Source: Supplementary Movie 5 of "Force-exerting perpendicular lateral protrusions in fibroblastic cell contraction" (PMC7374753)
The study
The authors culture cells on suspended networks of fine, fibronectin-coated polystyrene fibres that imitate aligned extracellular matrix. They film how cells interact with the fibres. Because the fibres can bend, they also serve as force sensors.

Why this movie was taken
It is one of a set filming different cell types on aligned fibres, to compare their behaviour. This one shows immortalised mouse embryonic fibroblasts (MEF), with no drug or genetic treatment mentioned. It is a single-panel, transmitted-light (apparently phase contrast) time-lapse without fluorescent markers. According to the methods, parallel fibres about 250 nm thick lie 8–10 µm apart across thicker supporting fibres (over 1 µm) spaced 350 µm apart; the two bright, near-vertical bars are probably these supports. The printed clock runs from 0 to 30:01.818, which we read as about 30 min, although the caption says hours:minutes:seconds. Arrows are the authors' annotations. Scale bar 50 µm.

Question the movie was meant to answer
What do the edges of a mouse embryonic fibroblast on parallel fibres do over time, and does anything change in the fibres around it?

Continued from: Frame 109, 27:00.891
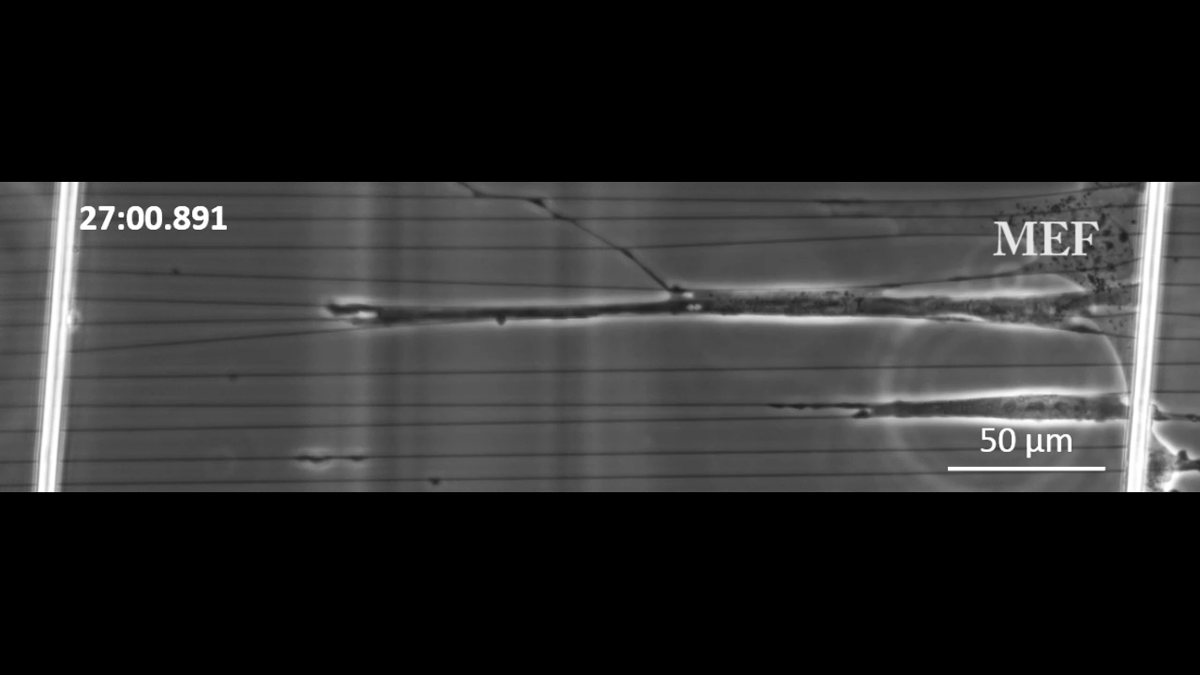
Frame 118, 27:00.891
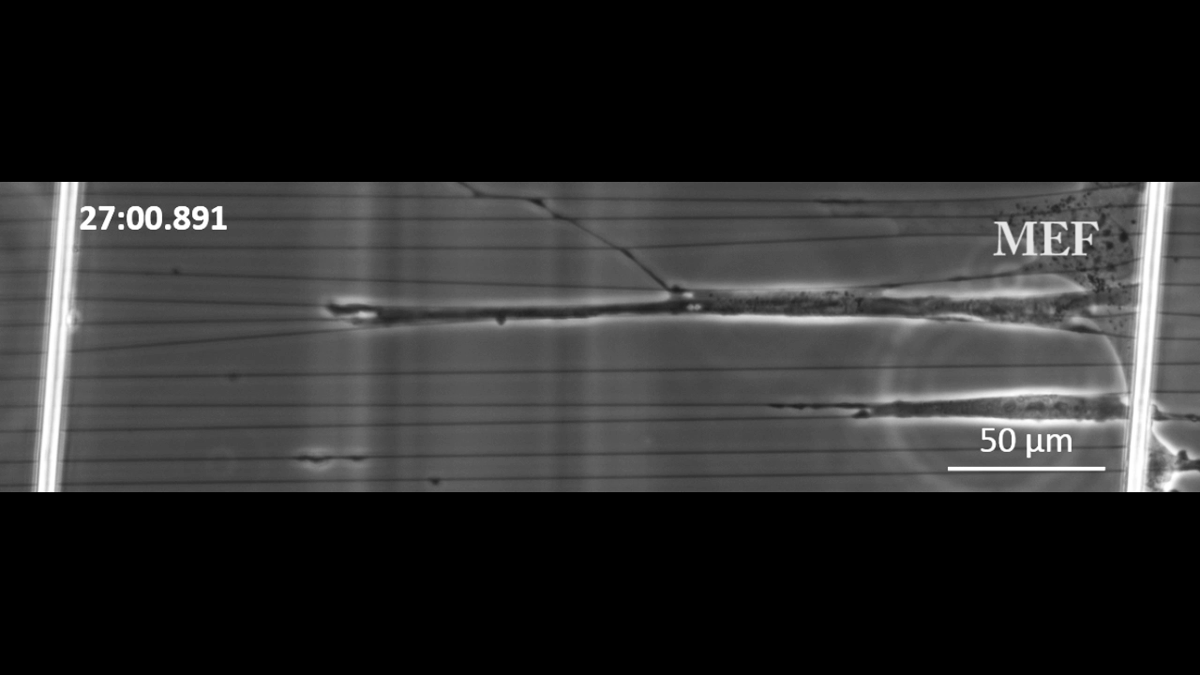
Neither fibroblast has visibly moved and the clock is unchanged, so this is the same time point held on screen; it does not show that the reopened fork or the compacted swelling is stable.

The held view gives the upper fibroblast's far end a better reference for pulling. The slanting fibre runs almost level beyond the far support, roughly 8–9 µm from its neighbours, then turns at the support and climbs toward the cell by about 3 µm over the first 40 µm. The fibre on the other side of the trio dips slightly toward the cell, while the middle one and the cell-free fibres stay nearly level. A fibre pinned at the support and drawn in only on the cell's side would look like this. The slanting fibre has also steepened, lying about 1.3 µm further inward some 80 µm from the support than it did at the opening. A fixed flaw or misaligned spinning would not change with time, so sustained and slowly increased actomyosin pulling is more likely, although a load point moving outward with the tip would also shift the fibre.

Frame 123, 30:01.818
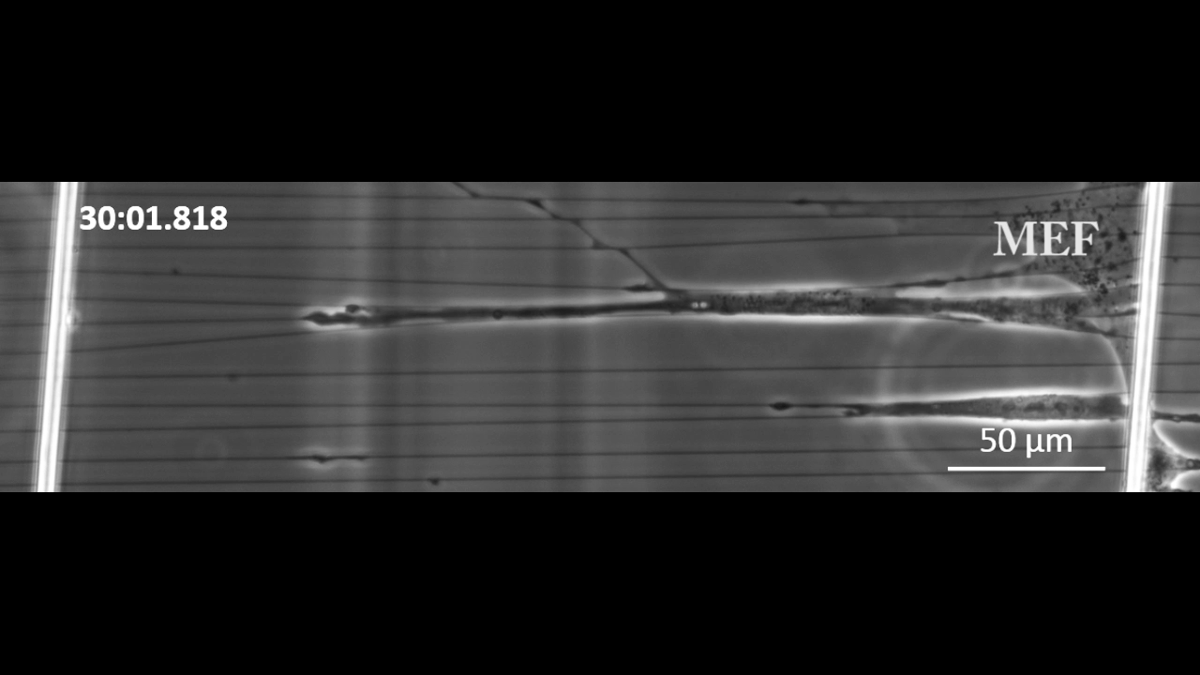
The upper fibroblast keeps extending by alternating between fibres while its pull at the far end stays about the same. There, the withdrawn prong on the middle fibre has re-extended about 15 µm, roughly 7 µm beyond the other's previous tip, while that prong has shrunk back to a knob. Actin assembly on one fibre probably outpaced adhesion loss on the other. The slanting fibre keeps its slope, so adhesions behind the tips probably bear the load.

At the oblique strand's base, a new slender process runs about 11 µm along the neighbouring fibre toward the far end, supporting attachment there. The strand now has a beaded kink where it crosses a fibre, suggesting local adhesion or tension. On the first flank, the process is thicker along its fibre, which has come another 0.3 µm closer to the cell. Near the closer support, the outer swelling has thinned into a process with a leading knob, and a new process follows the middle fibre as far as the support.

The second cell's leading material has condensed into a knob again. Beyond the support, the triangular base has flattened, so it was transient.

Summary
The fibroblasts attach only along suspended fibronectin-coated fibres. Actin assembly probably extends their edges, integrin adhesions hold them, and actomyosin tension draws fibres inward. At 0 min the upper cell was already a polarised spindle, about 200 µm long, with a forked far end and fibres bent toward it. By 6 min it had sent a thin stalk from its flank to a neighbouring fibre. By 9 min the stalk's tip had spread along that fibre, thin membrane had widened the bridge, and the fibre had begun to move inward; by 12 min thicker cytoplasm had filled the bridge. By 15 min a broad attachment had formed on the other flank. From 18 to 30 min the far tip advanced by alternating between fibres, and swellings and processes repeatedly formed and shrank near the closer support. The far tip ended about 35 µm further out with the other end still attached, so the cell mainly lengthened. The second cell's leading process thinned into beads from 18 min and partly retracted.

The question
Largely answered. The edges clearly extend, retract and spread along fibres: a stalk at 6 min that matures into a broad bridge, attachments on both flanks by 15 min, and a further-advanced far tip at 21 and 30 min. The fibres also change. The first lateral fibre, nearly 40 µm from the contact toward the closer support, stayed still until 6 min, then moved about 1 µm toward the cell by 9 min, 1.6 µm by 12 min and 3.4 µm by 30 min. Fibres that no cell held stayed within about 0.2 µm. The slanting fibre at the far end moved in by about 1.3 µm from 9 to 27 min, and near the closer support the second flank's fibre moved in by about 1.7 µm by 27 min. The timing fits pulling by the lateral protrusion, added to tension already present at 0 min. Part of the later shift could come from load points moving outward, and force and molecules were not measured.

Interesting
1. The oblique strand bends the second fibre out by about 1.7 µm in the first 6 min, with the apex at its crossing, before the lateral protrusion pulls. Its base drifts about 6 µm toward the far end by 30 min and its outermost visible part about 14 µm. It may be a cellular strand under tension, sliding over some fibres and gripping others. Sure of the bend and the drift, unsure of its identity. Test: membrane and actin labels with a wider view, then cut the strand.

2. Thin membrane reaches a fibre first, the fibre starts to move within about three minutes, and thicker cytoplasm fills in later (6–12 min). Contact and pulling may be established before organelles and volume are committed. Fairly sure of the sequence, unsure of the cause. Test: image actin, paxillin and a volume dye together, then inhibit Arp2/3 or myosin II.

3. The far tip swaps between the middle and strand-side fibres (21–30 min) without any loss of deflection in the slanting fibre. Adhesions behind the tips may carry the load while the tips explore. A tentative idea. Test: track paxillin and fibre deflection, then cut individual prongs by laser or inhibit myosin II.

